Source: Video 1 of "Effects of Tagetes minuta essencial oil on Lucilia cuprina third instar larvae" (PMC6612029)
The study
The authors place groups of 20 third-instar larvae (L3) of the Australian blowfly Lucilia cuprina in glass vials on filter paper (12.56 cm²) impregnated with 0.2 mL of Tagetes minuta essential oil in acetone, at a range of doses, and examine the larvae after 6, 24 and 48 h of contact, at about 27 °C and 70% humidity, to test the oil as a possible biopesticide.

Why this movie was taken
It is the solvent control at the 6 h time point. The larvae were exposed to acetone only, with no oil. Single view through a stereomicroscope, a bright round field on black, with a cluster of whole larvae; natural colour, no stain or fluorescent marker. Interval between frames and scale are not given.

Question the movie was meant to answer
What do the body surface, colour and movement of larvae look like 6 h after exposure to the solvent alone?

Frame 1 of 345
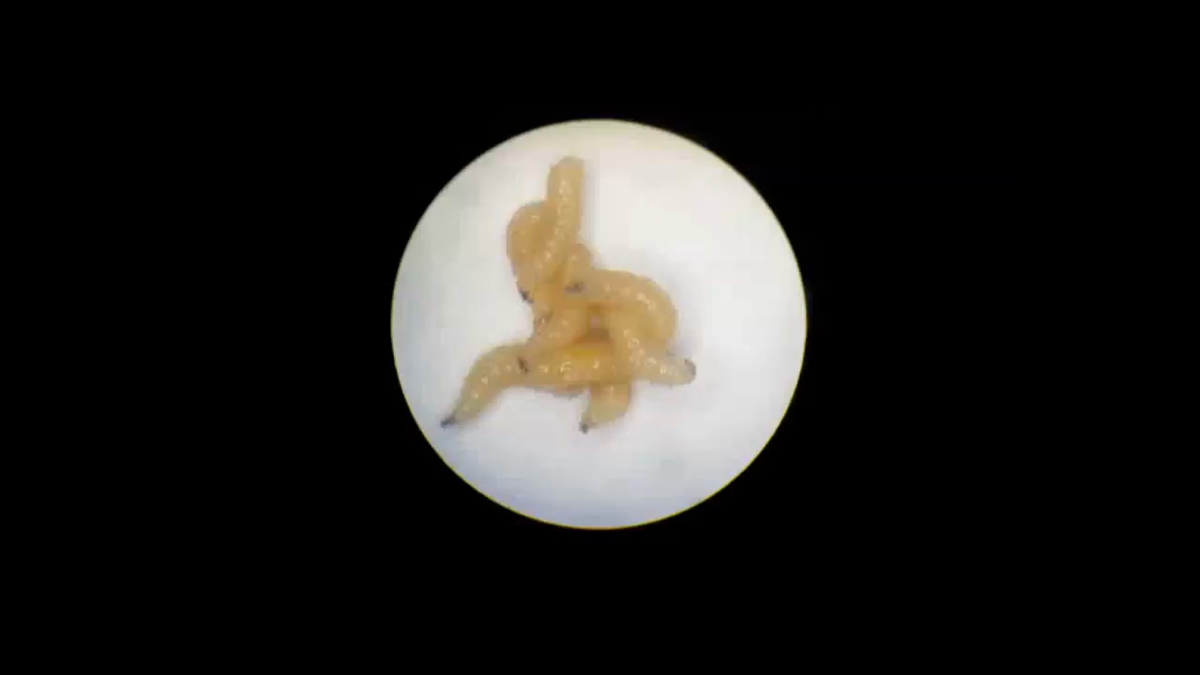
These are third-instar blowfly maggots, legless larvae that move by squeezing a fluid-filled body. Segmental muscles pull on a soft cuticle, and the pressurised haemolymph acts as the skeleton. In fly larvae generally, motor circuits in the ventral nerve cord drive waves of contraction along the segments, while the mouth hooks at the tapered head grip the substrate. Air enters mainly through a pair of hardened spiracular plates at the blunt rear.

The cuticle and spiracles are plausible entry routes for a volatile, lipophilic oil, and nerve or muscle failure would show as weak or absent crawling. This control asks whether acetone alone damages the surface, darkens the body or stops movement.

At this moment several larvae lie piled over one another, their bodies plump and smoothly curved, which suggests that turgor is maintained. The cuticle is moist-looking, cream and translucent, with no widespread darkening or shrivelling. A yellower patch in one larva is probably gut or fat body seen through the wall. Dark marks are confined to small spots, mostly at body ends: those at narrow tips fit mouthparts, and the one at a broader end may be spiracles. The bent postures suggest active muscle, but a single frame cannot show movement.

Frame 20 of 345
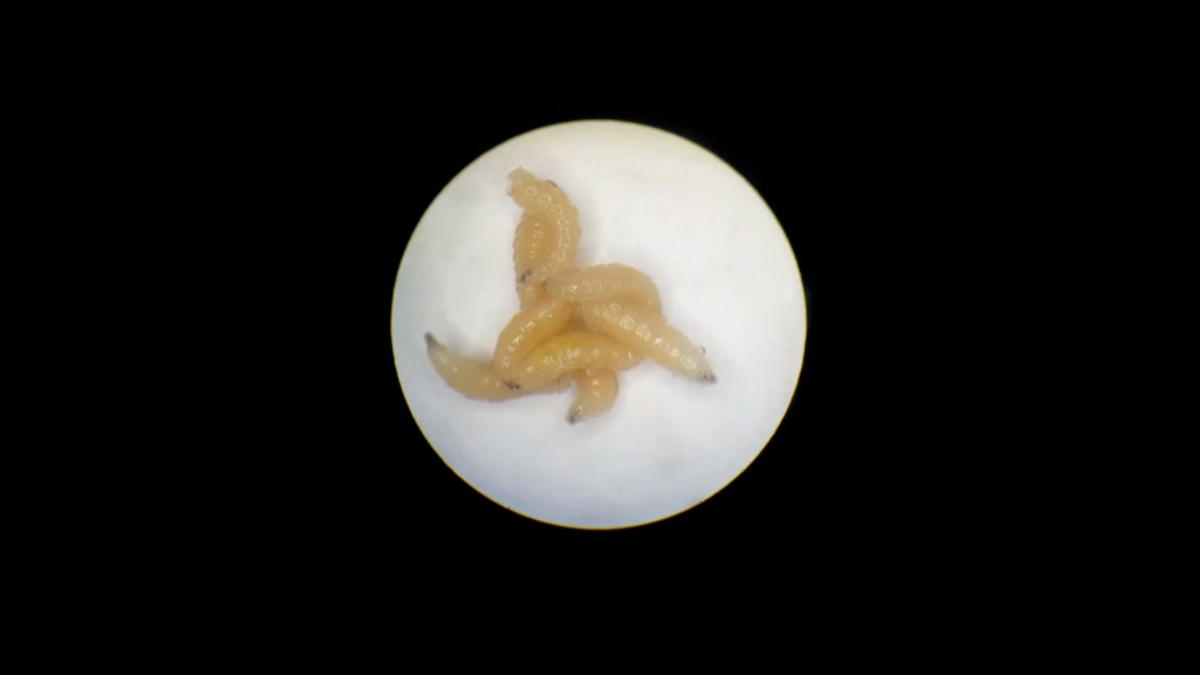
The larvae are alive and actively searching, which a single frame could not show. The larva at the edge of the cluster first draws in its front end, which becomes short and stout, then swings it sideways and stretches it into a thin, upturned taper. Shortening with widening, then lengthening with narrowing, is what a muscular, fluid-filled body of nearly constant volume should do. Stronger contraction along one flank probably produces the bend, as muscle imaging shows for head sweeps in *Drosophila* larvae (PMC3156121).

A second larva lifts its front end and reaches across its neighbours, while the one beside it retracts its tip and then extends it. These sweeps resemble head-casting, which in *Drosophila* larvae samples the surroundings before a turn. Dark tips travel with the tapered ends, supporting mouthparts. Paired dark marks on two blunter ends move less, but they are as dark as the mouthparts, so they could be either spiracles or mouth hooks of heads held partly drawn in.

The cuticle folds and stretches without new darkening, so acetone has not abolished neuromuscular control in these larvae.

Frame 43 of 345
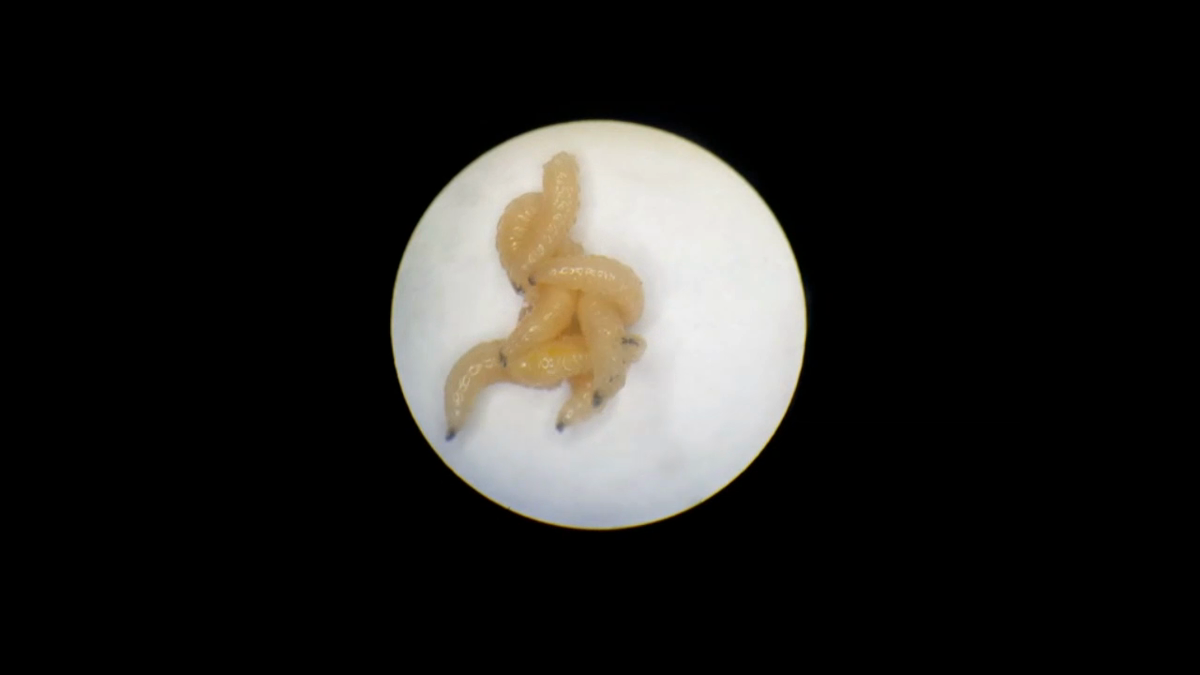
The larvae are still searching, and the one at the cluster's edge now completes a full side-to-side sweep. It first pulls its front end in, and the dark tip becomes a blurred grey patch inside a blunt, rounded end. It then swings across, pushes the tip out again, shortens slightly and extends once more. This fits the hardened mouthparts and their internal skeleton being drawn back by muscle, then driven out, probably by haemolymph pressure as segments behind contract.

The larva lying across its neighbours also retracts and re-extends its tip. Another, on the opposite side, curls its front outward and then turns it back over the pile, uncovering another dark-marked body end. The cycles are not in step, so each larva is probably moving under its own motor control while also being pushed by contact. The cluster stays together: they sweep and bend more than they travel. The cuticle still shows no spreading darkening.

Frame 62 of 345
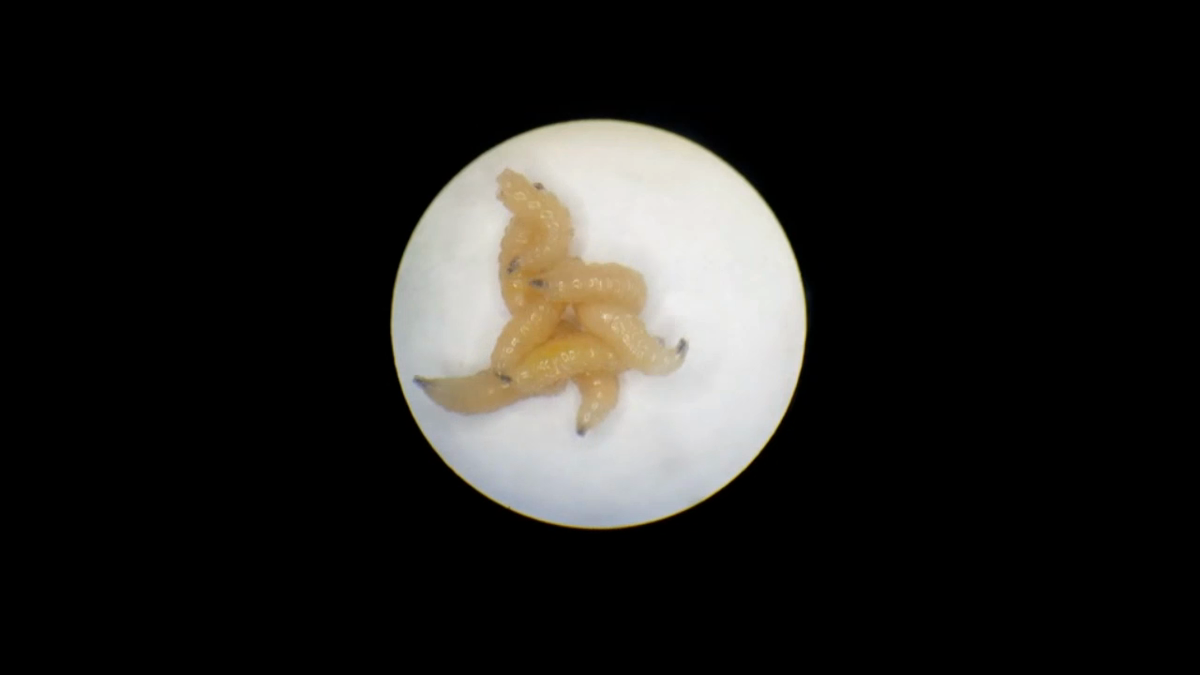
The larvae keep casting, and one near the middle now makes a wide, nearly continuous sweep. It pushes its dark tip out, swings its front away from the pile, then hooks the tip upward, while its rear stays beneath a neighbour. Probably the posterior segments serve as an anchor, and muscles shortening on one flank steer the pressurised front.

As the front stretches, its wall becomes clear enough to show dark rods running back from the tip. These fit the cephalopharyngeal skeleton, the internal lever system that works the mouth hooks. The opaque, creamy content stays further back, probably fat body and gut, so this paleness is normal anatomy rather than solvent damage.

The larva at the cluster's edge repeats its cycle: it blunts, swings with the mouthparts withdrawn inside, then quickly extends a fine taper. The larva lying across the others shortens late, and its segmental folds stand out. Repetition without obvious weakening supports intact neuromuscular control after acetone.

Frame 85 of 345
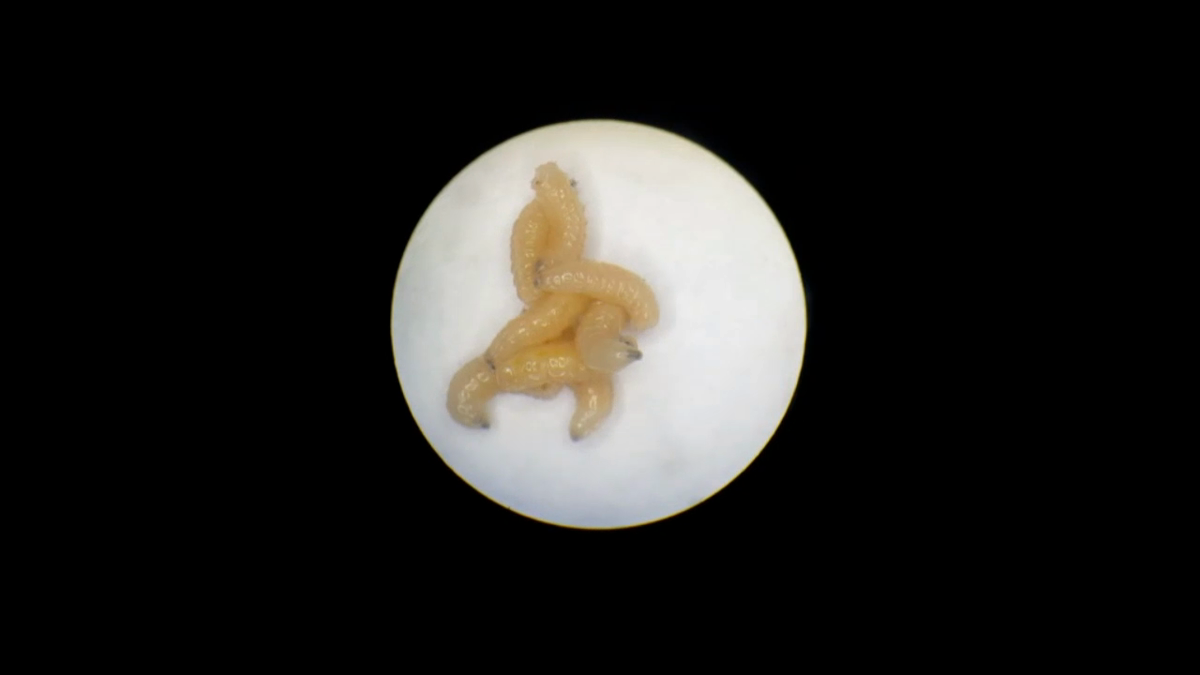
The larvae are still probing, and the middle one reverses its reach. It pulls in its upturned tip, stretches long and thin across a neighbour, then shortens abruptly into a swollen, glassy bulb before swinging back and pushing the tip out again. Probably muscles retract the head and haemolymph collects in the front segments, ready to drive the next extension. The front is clear even when blunt, so my earlier link between clarity and stretching was too simple: this region probably just holds more fluid and less fat body. Paired dark rods inside the bulb support the cephalopharyngeal skeleton.

A thin front also shoots out from beneath this larva, probably from the yellow-patched one, and withdraws just as quickly. The larva at the cluster's edge blunts, swings and curls its tip back beneath itself, while the one lying across the others draws in its tip and arches. The larvae remain vigorous, with no new darkening, though their contacts may be prompting some turns.

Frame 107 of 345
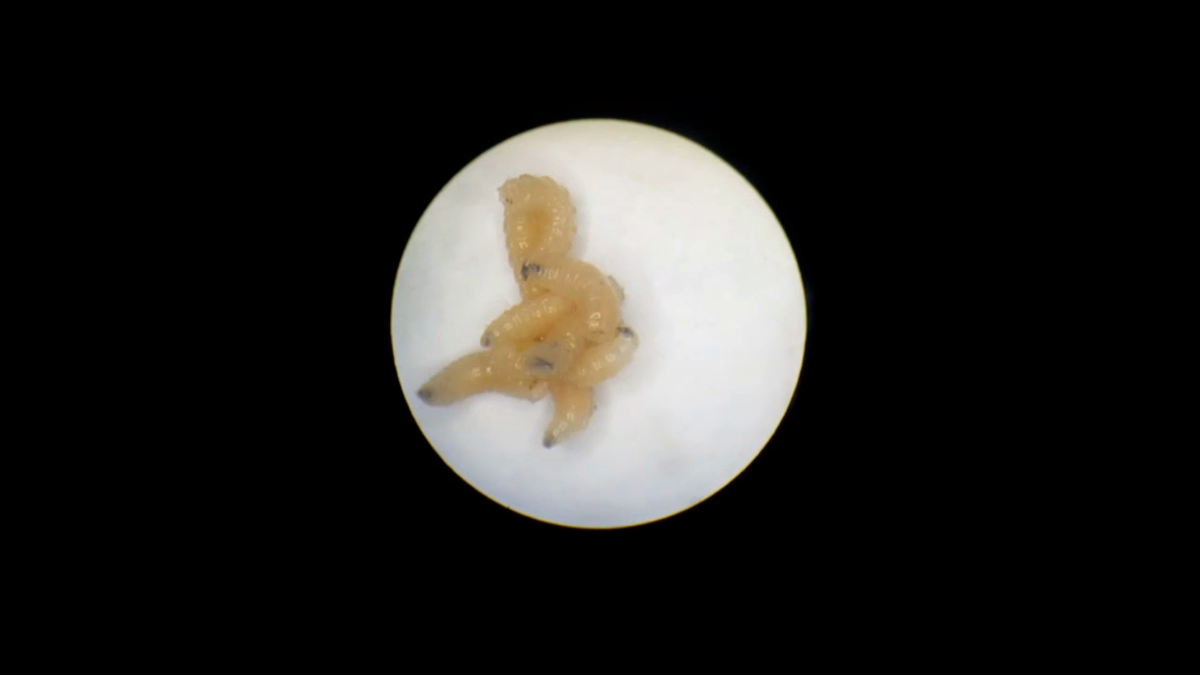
The larvae now steer their reaches in different directions, and the middle one swings across nearly the whole pile. It lowers its extended front over a neighbour, sweeps toward the cluster's edge with the mouthparts out, then withdraws them into a blunt, clear front where the dark rods show through. Probably muscle shortening shifts from one flank to the other, before retractors pull the head in.

The yellow-patched larva pushes a long taper out from beneath it, then shortens and hooks its tip up against a neighbour. Its yellow patch shifts forward during the reach and mostly back afterward, supporting internal contents carried by body movement rather than a surface stain. Gut or fat body remains possible.

The edge larva uncurls and stretches away from the group, while the one lying across the others shortens and bends more sharply. Strong, reversible movements persist, without spreading darkening, so these controls still show no motor failure.

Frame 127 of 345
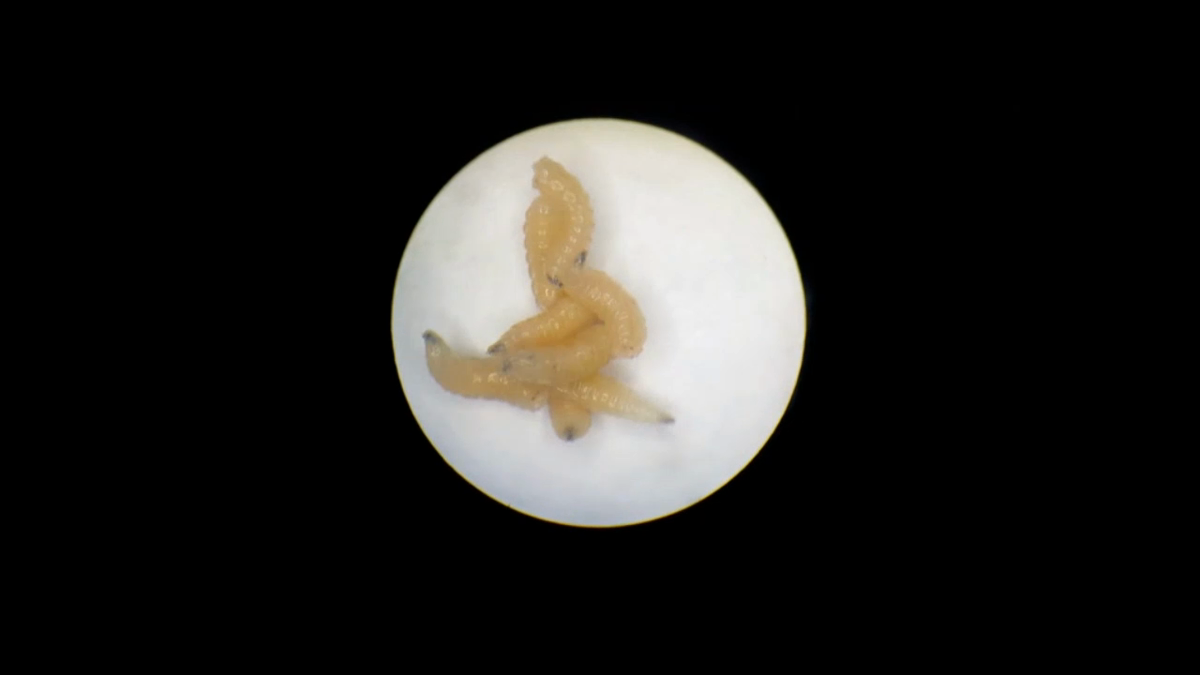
The larvae repeatedly withdraw the head, reorient, then extend again. The edge larva shows the order clearly: it reaches outward in a long taper, blunts with its mouthparts inside, then turns and pushes a small, narrow tip up from a still-broad front before the segments behind lengthen. The head segment probably everts first as haemolymph is pushed forward, and the following segments then follow.

The larva hooked against its neighbour straightens and stretches a thin taper away from the pile, while the lower one shortens to a rounded end. The middle larva reaches over the edge larva's back, its dark rods visible through the clear front wall, and covers the yellow patch.

In the upper part of the pile, two sets of dark marks that overlapped now separate as the uppermost larva loosens into an S. Some movements I credited to the larva lying across the others may therefore have involved two heads. Vigour and cuticle colour remain unchanged.

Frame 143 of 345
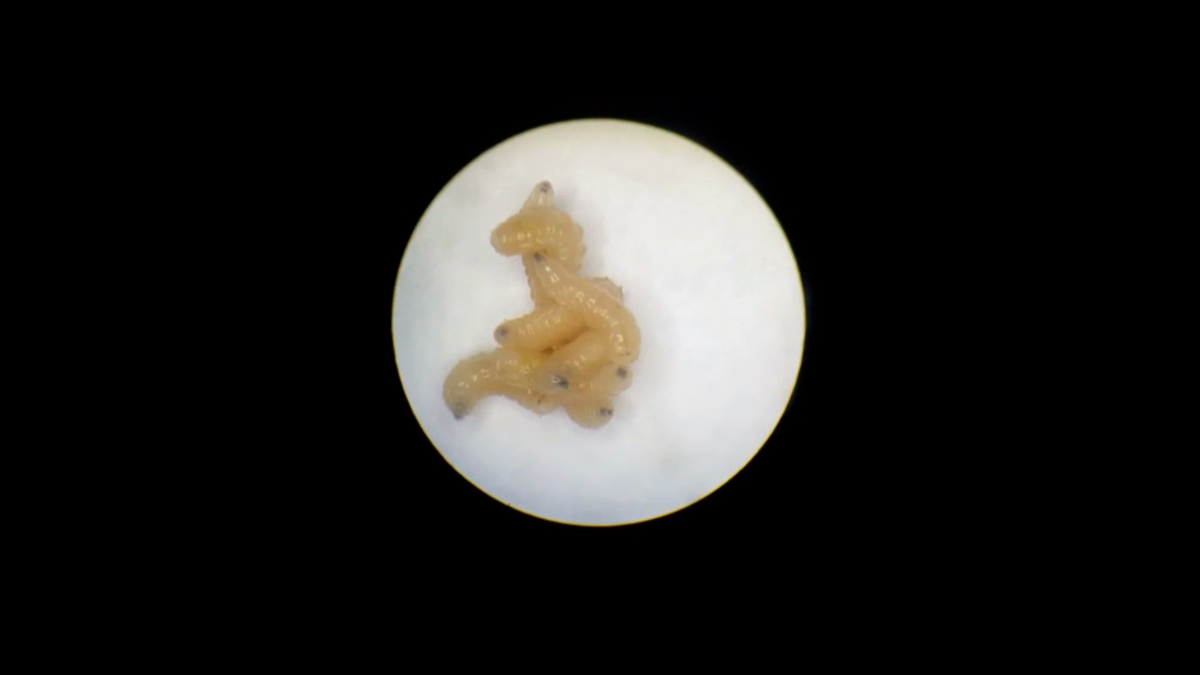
Several touching larvae now pull in their heads almost together, a partial exception to the unsynchronised cycles noted earlier. The yellow-patched larva shortens first. Then the middle larva, the edge larva and the one just above it withdraw their mouthparts in quick succession. Contact may trigger this, since head touch makes *Drosophila* larvae pause or retract, but a shared disturbance or chance could also explain it.

The middle larva collapses from a long reach into a clear bulb, uncovering the yellow patch. Its dark rods then turn inside the bulb, so muscles can probably re-aim the mouthparts before the head extends. The edge larva stays blunt as it swings, then bends downward and begins to push its tip out.

Meanwhile the larva lying across the others lengthens into a taper, confirming that one of the two dark marks there is its head. The uppermost larva curls tighter, and a clear head shoots out from behind it, probably a partly hidden neighbour's. Movement remains vigorous.

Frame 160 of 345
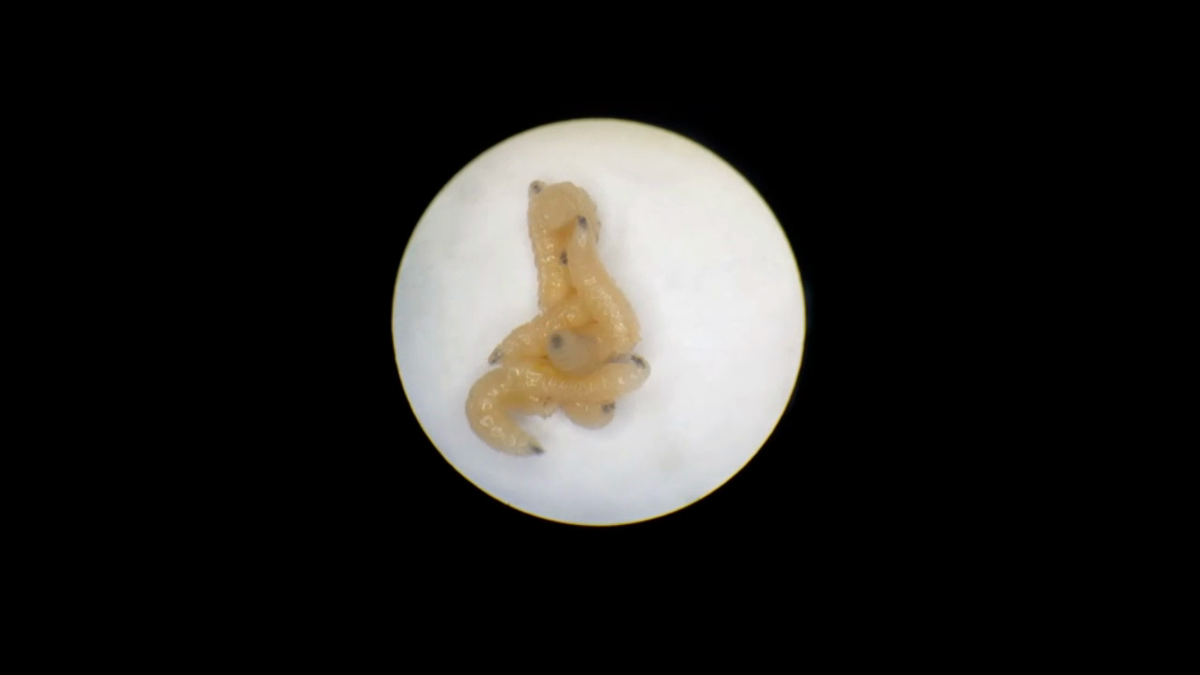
The larvae recover from that shared withdrawal on different schedules, which argues against one sustained disturbance driving the group. The edge larva has its tip out first, curls it beneath itself, blunts briefly and ends in another reach. The middle and yellow-patched larvae extend together in opposite directions, then both shorten. That partial match could come from mechanical contact, since their bodies press together, or from similar cycle lengths.

The middle larva re-aims before extending: its blunt head turns, then the dark rods move forward as the front narrows. It pushes over its neighbour's head, then retracts and lifts a swollen front clear of the pile. The rear probably braces this lift while muscle tension stiffens the fluid-filled body.

The larva lying across the others retracts and reaches in a new direction. Meanwhile, the lowest larva stays blunt and barely moves. The paired dark marks on its rounded end are probably mouthparts drawn inside, because this is the same front that carried a pointed dark tip before it shortened. Some heads can therefore rest while their neighbours search. Repeated recovery, without spreading darkening, still shows no motor failure.

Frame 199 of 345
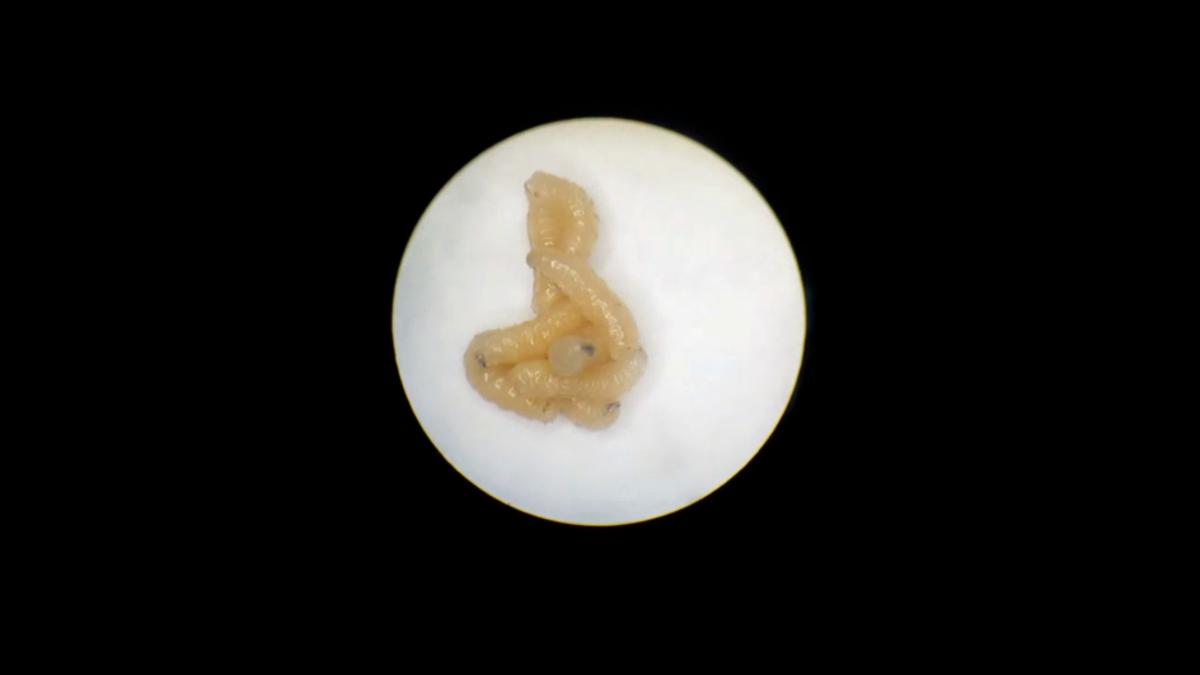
The larvae are still steering whole-body reaches, and the edge larva makes the clearest reversal of bending so far. It stretches outward, pulls its mouthparts into a blunt front, swings away from the pile, then curls back the opposite way until its head is tucked against or beneath the larva just above. Its small rear marks scarcely move, which supports the idea of a posterior anchor, while the stronger contraction probably switches from one flank to the other. The tucking may be contact-seeking, as blowfly larvae commonly aggregate, but a neighbour could simply have slid over it.

The middle larva turns its blunt head, shoots out a long, clear taper, and collapses back into a bulb with its rods re-aimed. The yellow-patched larva extends the opposite way and withdraws; the patch again seems to shift forward with the reach, as internal contents would.

The larva lying across the others also reaches sideways and curls its tip down. Solvent-exposed larvae still bend strongly on both sides, without spreading darkening.

